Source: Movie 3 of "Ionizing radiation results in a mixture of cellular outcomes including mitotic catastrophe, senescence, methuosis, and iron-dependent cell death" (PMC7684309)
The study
The authors expose a panel of mouse cell lines to different doses of X-rays and examine how the cells respond, using cell death assays, inhibitors, high-content imaging and flow cytometry.

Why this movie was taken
It is one of four time-lapse movies, one per cancer cell line, made to follow cell morphology after a single 20 Gy dose. This one shows MCA205 mouse fibrosarcoma cells, in which no K-Ras mutation was found at codon 12 or 13. Cells were seeded in a 96-well plate and irradiated the next day; Sytox Green was added 3 h after irradiation. Single panel: phase contrast (grey) overlaid with Sytox Green (green), a dye that marks cells whose plasma membrane has become permeable. Incucyte ZOOM at 37 °C, one image per hour; the printed clock runs from day 0, 0:00 to day 6, 15:00. Scale bar 300 µm; printed field 1.70 x 1.27 mm. No unirradiated control is shown in this movie.

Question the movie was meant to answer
How do the shape, number and Sytox Green signal of the irradiated cells change, if at all, over the following days?

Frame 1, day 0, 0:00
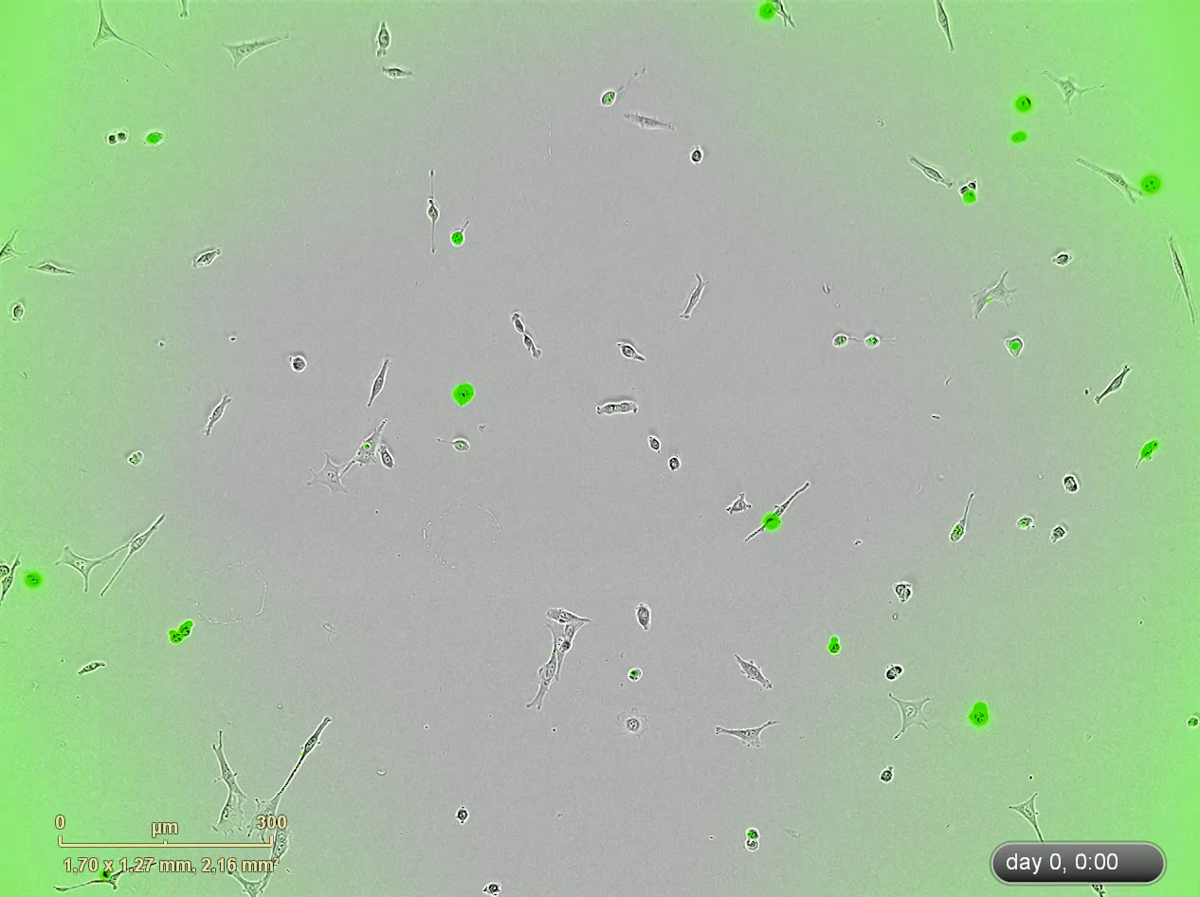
MCA205 cells are mouse fibrosarcoma cells: adherent and mesenchymal, they pull themselves along the plastic on actin-rich protrusions and normally divide about once a day. A 20 Gy dose should break each genome at hundreds of sites, judging from other mammalian cells. ATM and ATR signalling would then halt the cycle while repair proceeds. The movie asks what follows: recovery, lasting arrest with enlargement, failed mitosis, or death. Sytox Green reports the last of these, because it is kept out by an intact plasma membrane and fluoresces on binding nucleic acid once that barrier fails.

The clock probably starts some three hours or more after irradiation, since the dye was added then. The population is sparse, and most cells still look mechanically competent, stretched into spindles or small stars with fine processes and few neighbours. Others are compact and rounded, which could mean poor attachment, mitosis or early death. A minority already take up Sytox strongly, including round, detached-looking bodies, and a few show weak, partial signal. So early, these may be losses from seeding and handling rather than radiation; without an unirradiated control, the frame cannot separate them. The diffuse signal toward the field edges is background, not dying cells.

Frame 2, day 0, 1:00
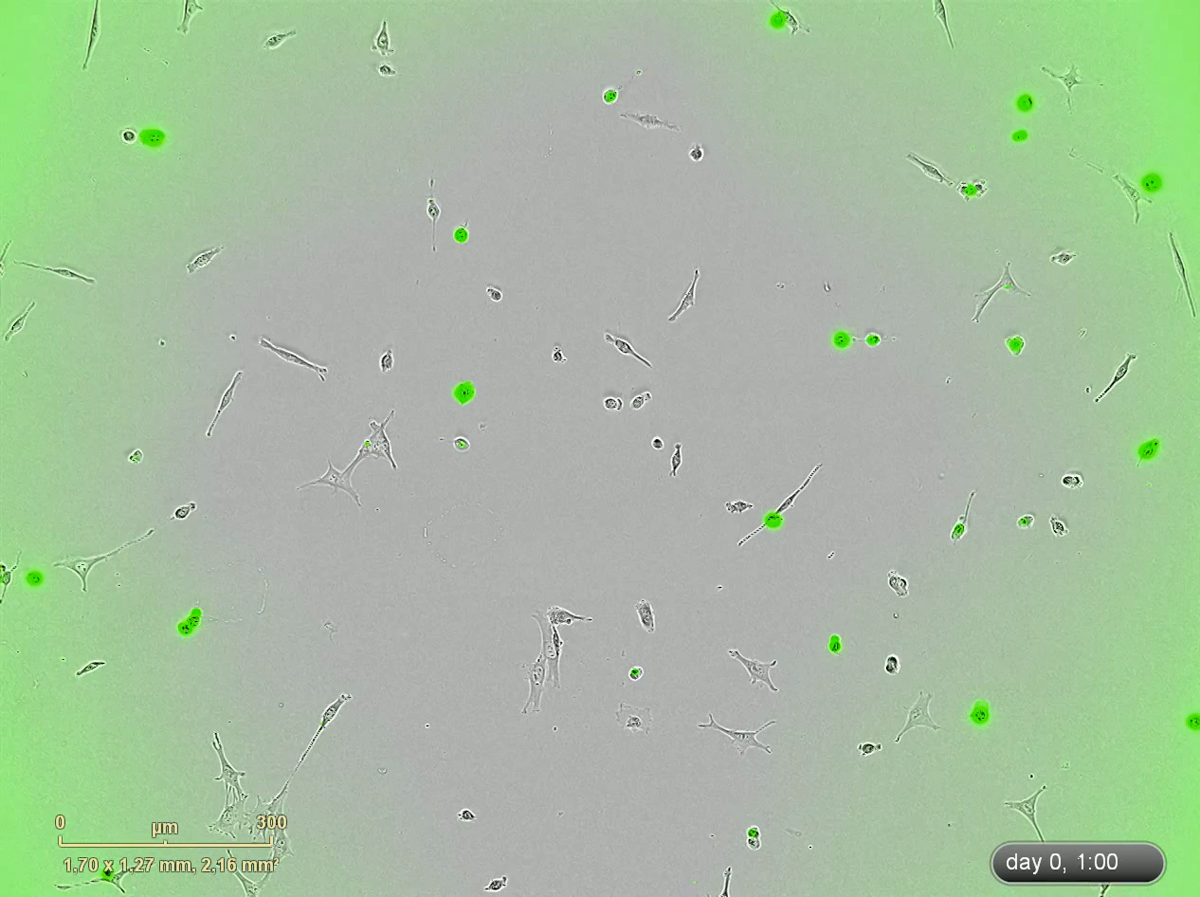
The population is splitting in two: cells with failing membranes are finishing dying, while most others still reshape and crawl. Bodies with weak or patchy Sytox an hour ago, including one of the linked pair right of centre, now fluoresce strongly across a rounder, swollen outline. The dye is probably reaching much more nucleic acid as the membrane barrier collapses. Most of the increase is in cells already compromised at the start, so it says little yet about a delayed response to radiation.

Several unstained compact cells put out processes or stretch into short spindles, so at least some were living and motile rather than dying. Spindles and stars also shift and redraw their protrusions, which takes working actin and ATP. Near the centre, one elongated profile is replaced by two compact, unstained cells side by side. That could be a late division or two touching cells separating, and hourly images cannot distinguish them.

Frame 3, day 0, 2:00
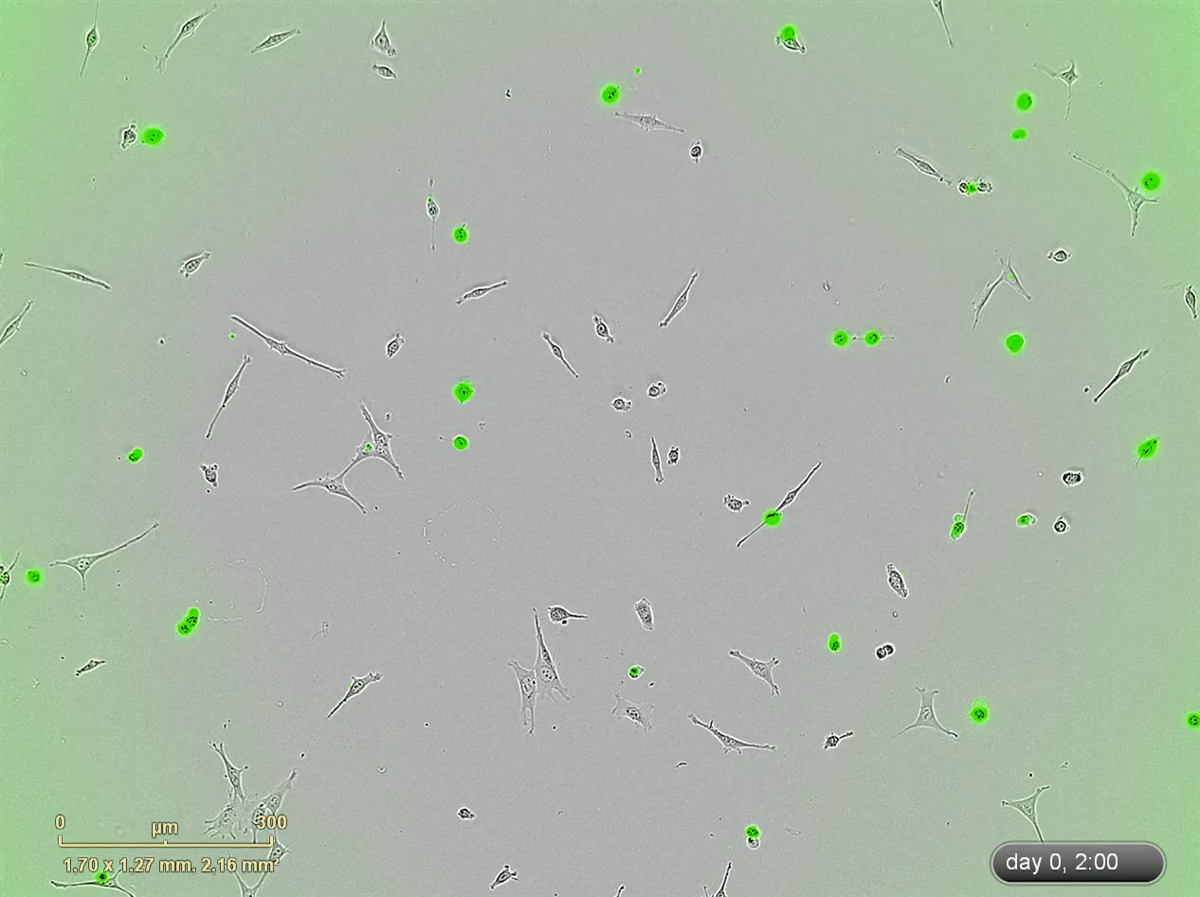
Surviving MCA205 cells are still spreading and migrating, so 20 Gy has not yet disabled their adhesion or actomyosin machinery. Near the lower-left cluster, a cell that trailed a long, beaded tail back to its neighbours has let go and pulled most of it in. This is the rear-release step of mesenchymal migration, which probably needs adhesion turnover and myosin contraction. Several compact cells near the centre have stretched into spindles, more evidence that they were still attaching or re-spreading. One rounded cell at lower right now looks two-lobed, perhaps a late division or blebbing.

Permeabilisation is still spreading among cells already failing: two small bodies left of centre with weak, partial Sytox now stain strongly, even as the background fell. By contrast, the Sytox speck on the retracting cell travels with it, and another stays confined on a well-spread cell. These are probably adhering or engulfed debris rather than early membrane failure.

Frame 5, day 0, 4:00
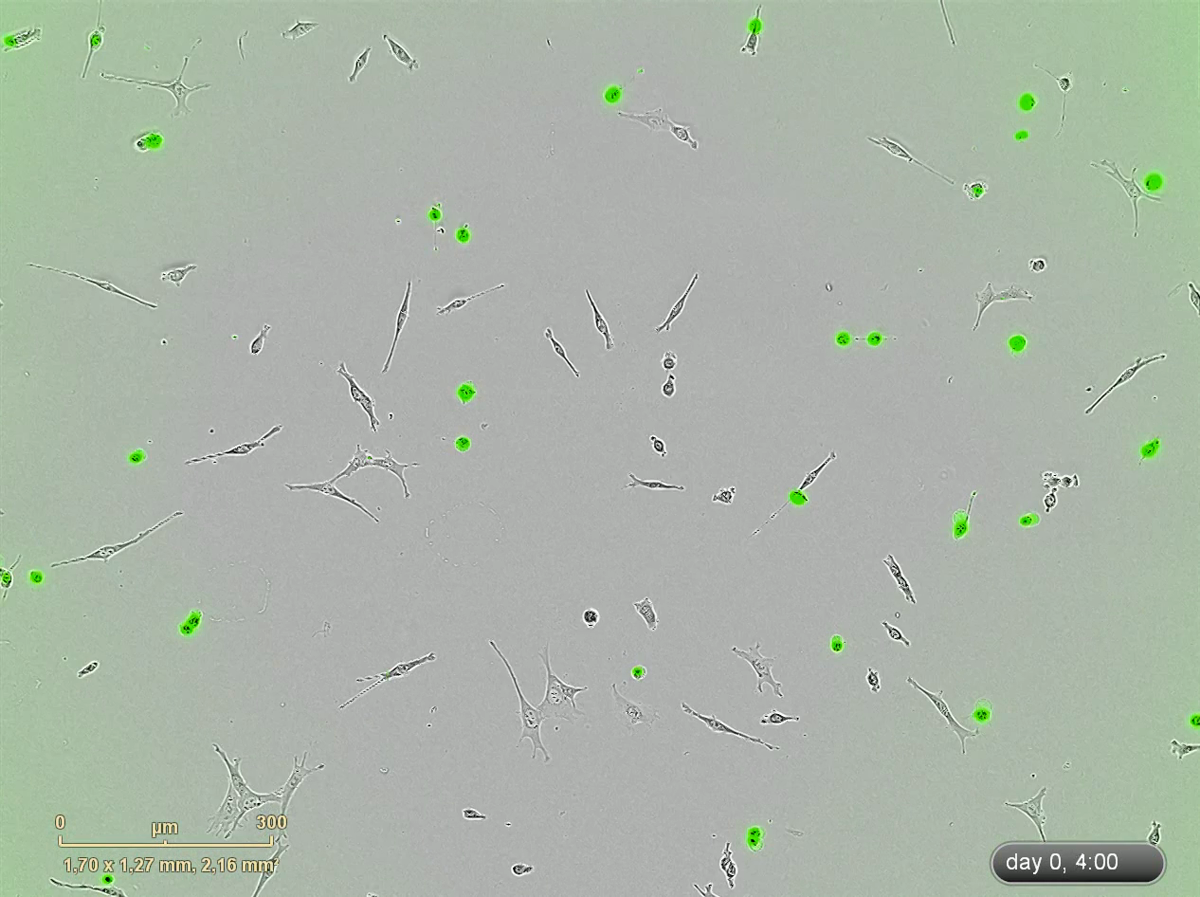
At least one MCA205 cell has completed division despite 20 Gy. The two-lobed cell at lower right separates into two small, unstained cells that grow processes, so the earlier alternative of blebbing now looks unlikely. A rounded cell farther right follows a similar course, becoming lobed and then resolving into two touching bodies with protrusions, probably a second division. These cells are at least five hours past irradiation, longer than a normal mitosis, so they probably entered mitosis after the dose, through an incomplete or already released G2 checkpoint. Phase contrast cannot show whether the daughters inherited intact chromosomes. Near the centre, a tailed cell has rounded up, perhaps for mitosis.

Death is also reaching cells that had been unstained. In the upper left-centre, a thin bipolar cell lost its long processes, shrank beside small fragments and became Sytox-positive by 4:00. Retraction followed by permeabilisation fits apoptosis with secondary membrane failure, but radiation cannot be singled out as the cause. Most other spindles keep migrating.

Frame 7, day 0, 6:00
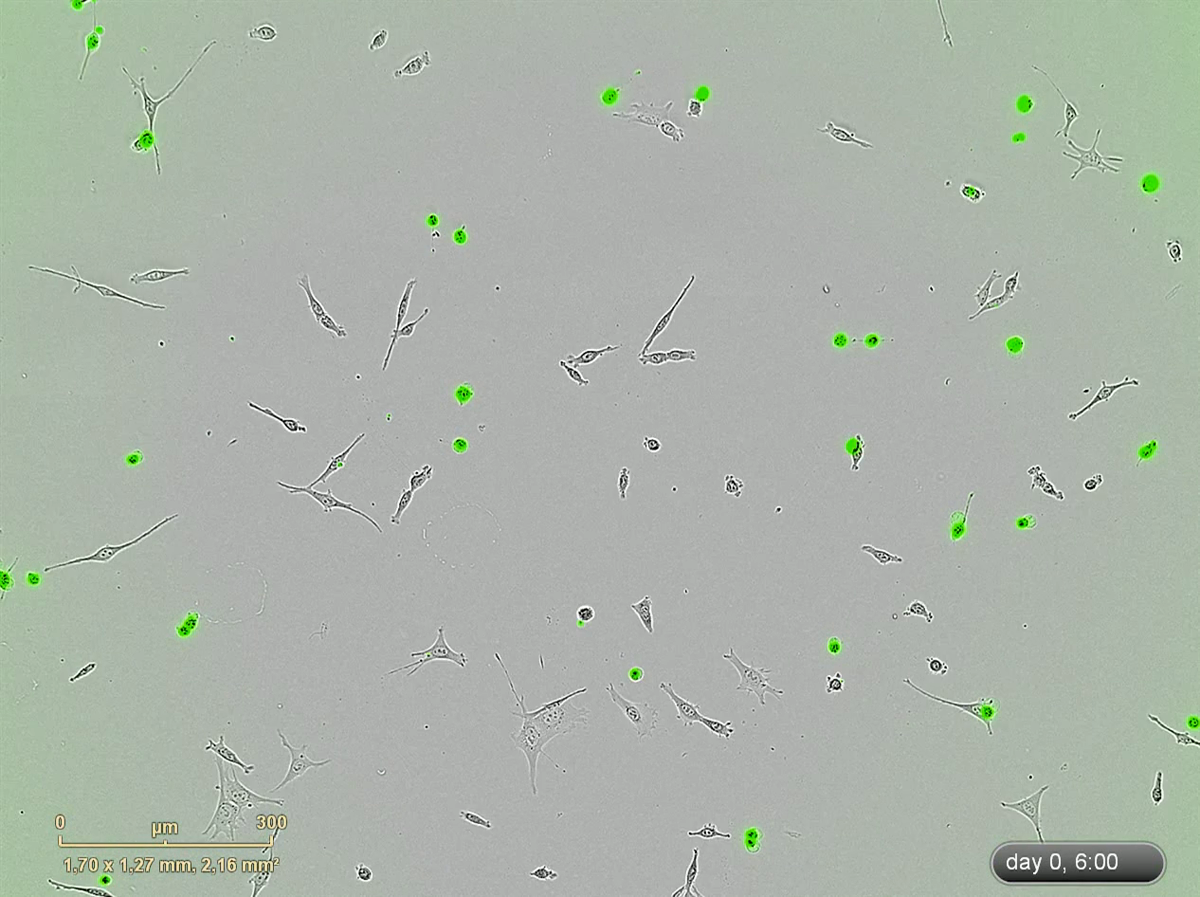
The surviving MCA205 cells remain highly motile, and no new wave of membrane failure appears. Near the centre and at the top of the field, two living cells shorten, move on and redraw their protrusions while each keeps a Sytox-positive body against it for roughly 100 µm. The corpses are probably stuck to the migrating cells and dragged along, though partial engulfment is possible. Other live cells grow against stationary corpses, at lower right for example, so Sytox overlapping a stretched cell is not in itself evidence that this cell is dying.

Compact shape is also often reversible. Left of centre, a bipolar cell pulls in and re-extends within two hours, which fits ordinary migration at least as well as mitosis. The dark rounded cell below centre stays round without dividing and now has a Sytox-positive speck beside it. It could be arrested in mitosis, poorly attached or beginning to die. I see no unambiguous new division.

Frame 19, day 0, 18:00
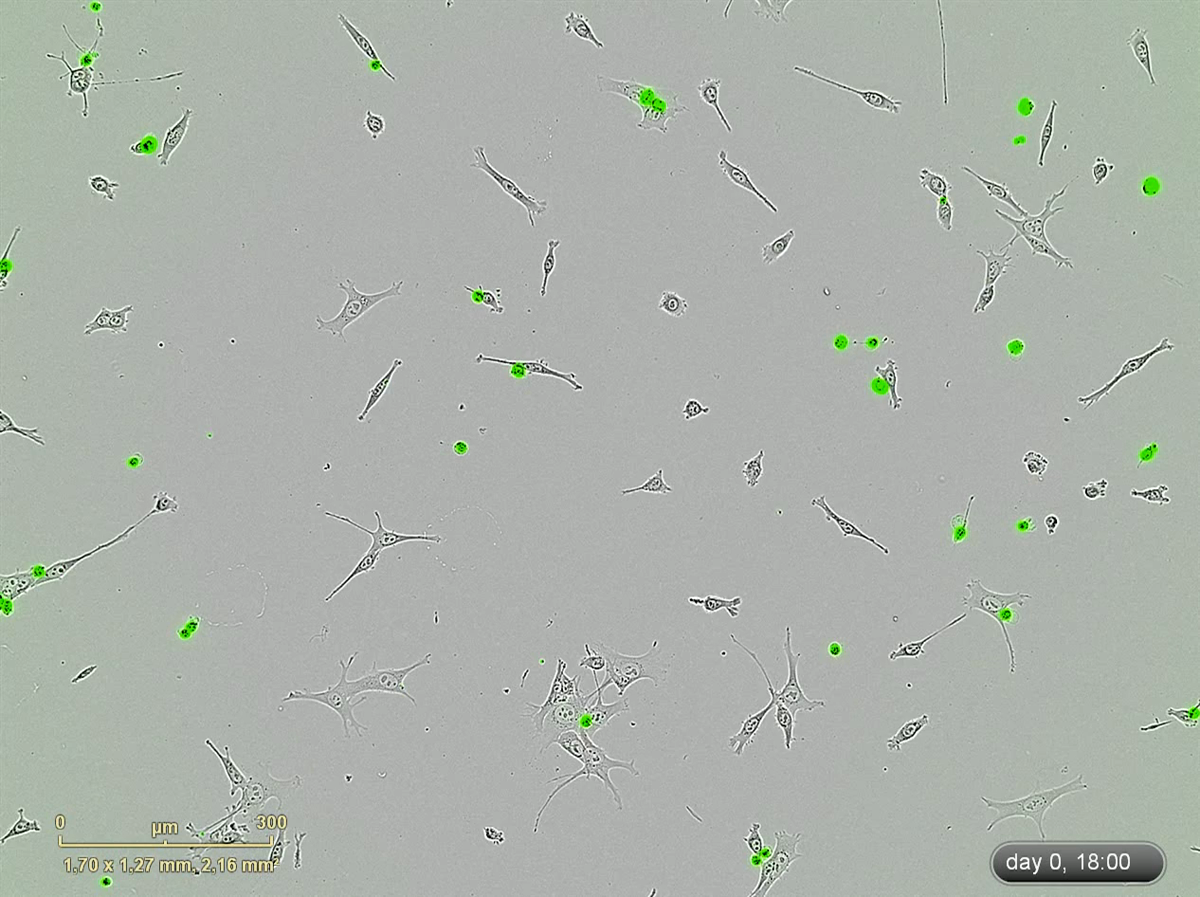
The MCA205 population is persisting without either a death wave or obvious net expansion: Sytox-positive bodies do not clearly increase over these twelve hours, and unstained cells stay roughly as numerous. Twelve hours is less than a normal cycle, so this fits a checkpoint slowdown but does not prove arrest. Rounding and re-extension continue, though hourly images leave possible divisions uncertain.

Actomyosin-driven migration remains strong enough to gather corpses. At the top, two Sytox-positive bodies come together against a flat, living cell and stay there; right of centre, a cell carries another corpse on a long detour, rounding around 12:00 and re-stretching by 14:00. Sticking still explains this, although engulfment cannot be excluded.

Below centre, neighbours migrate into a compact cluster, drawing a corpse in with them, so its growth need not mean proliferation. Several cells there and at lower right are now broader. That could be early enlargement without division, or simply fuller spreading.

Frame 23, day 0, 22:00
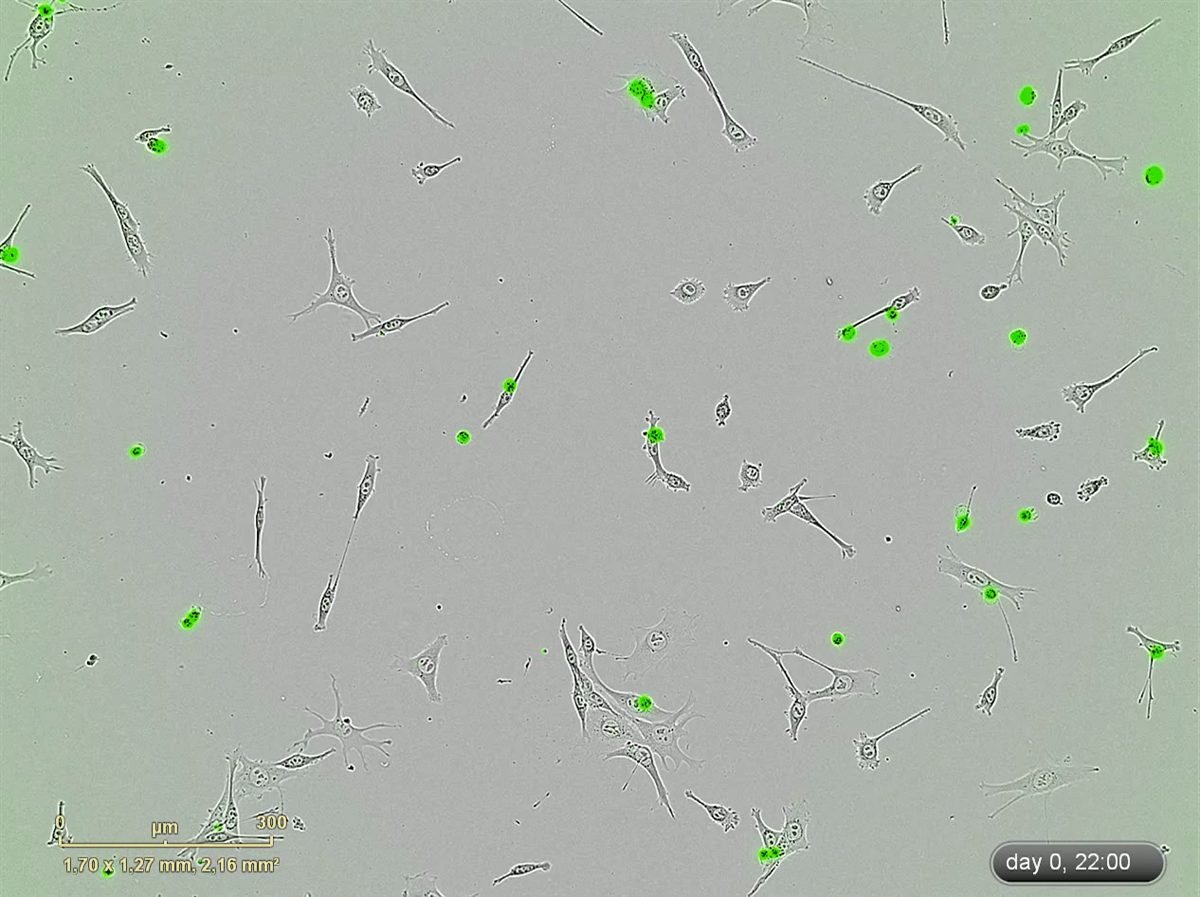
The MCA205 cells are still powering rapid mesenchymal migration, and exchanging corpses shows that at least some are held by surface adhesion. Right of centre, a stretching cell drags its large Sytox-positive body toward two others, touches them by 21:00, then leaves the large one behind and pulls a smaller one along. For this cell, that makes stable engulfment of the large corpse unlikely. Another carrier crosses roughly 200 µm in four hours to meet a spindle cell, so its motility is not obviously impaired.

I see no clear new membrane failure or completed division, so the stall in numbers continues. Left of centre, two adjoining cells draw apart yet stay joined by a thin, beaded strand. This could be a migration tether or an unresolved cytokinetic bridge.

In and beside the lower cluster, a few cells stay broad and thin with prominent nuclei. Early enlargement during arrest is plausible, but ordinary spreading still explains it.

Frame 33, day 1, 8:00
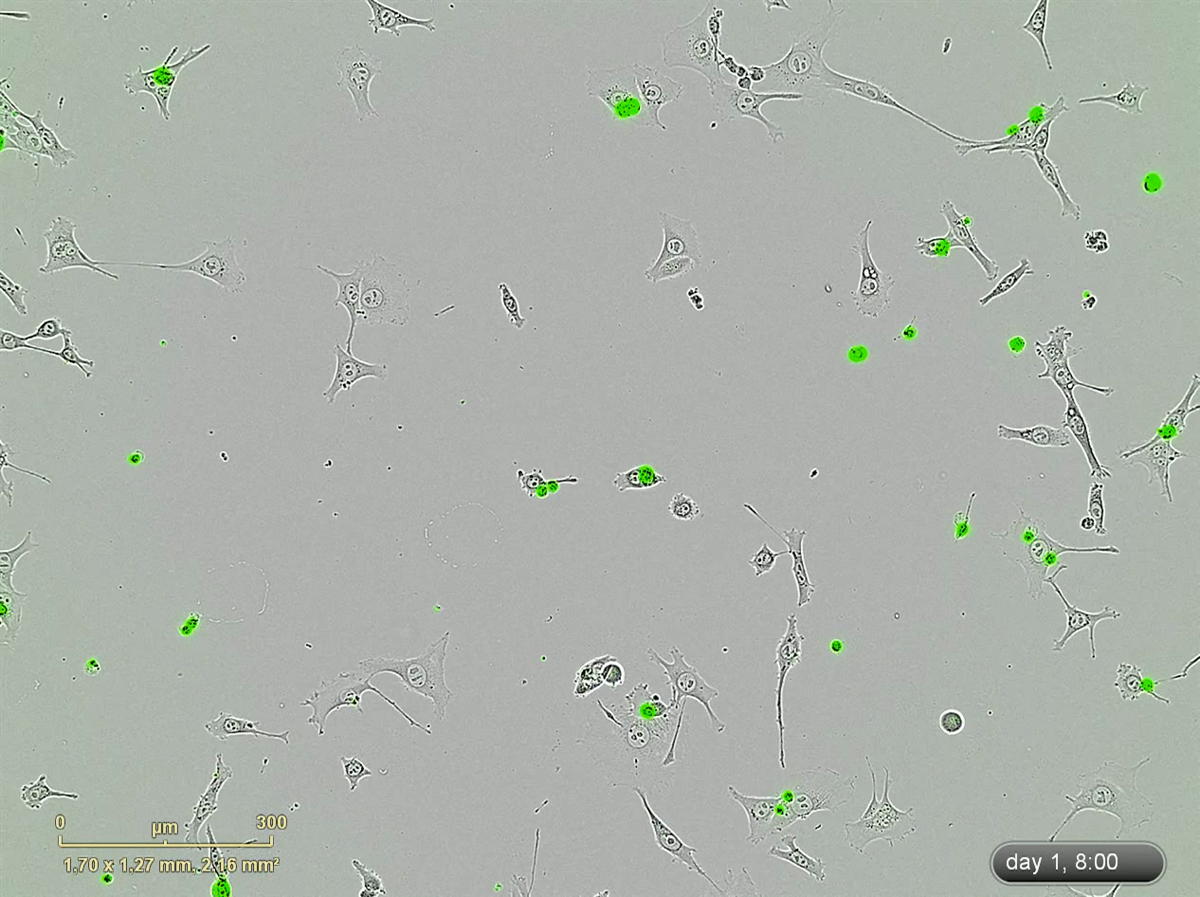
MCA205 cells now begin to round up and bleb one after another, more than 30 hours after the dose, which fits cells reaching mitosis late at least as well as it fits death. At lower right, a stellate cell with a single nucleus at 6:00 is a smooth sphere at 7:00 and 8:00, probably mitotic rounding after a delayed checkpoint. In the lower cluster, a broad corpse-bearing cell rounds at 6:00 and is lobed and re-spreading by 8:00. Two more cells, at upper right and at the top, are spread at 7:00 but tightly blebbed at 8:00. Blebbing accompanies both apoptosis and exit from an abnormal mitosis, so their fate is open, as is that of a spindle beside the lower cluster that has been compact and lumpy since 3:00.

All of these exclude Sytox and the number of stained bodies has not risen, so no wave of membrane failure has begun. The one clear loss is small: a body beside a stellate cell at upper right breaks into fragments by 5:00 and gains a Sytox spot by 8:00. It could be a small dying cell or a severed process.

Many survivors, including isolated ones, are now flatter and broader with prominent nuclei, which strengthens the case for growth without division. The beaded strand left of centre is gone by 0:00, its cells separate, so any bridge did not persist.

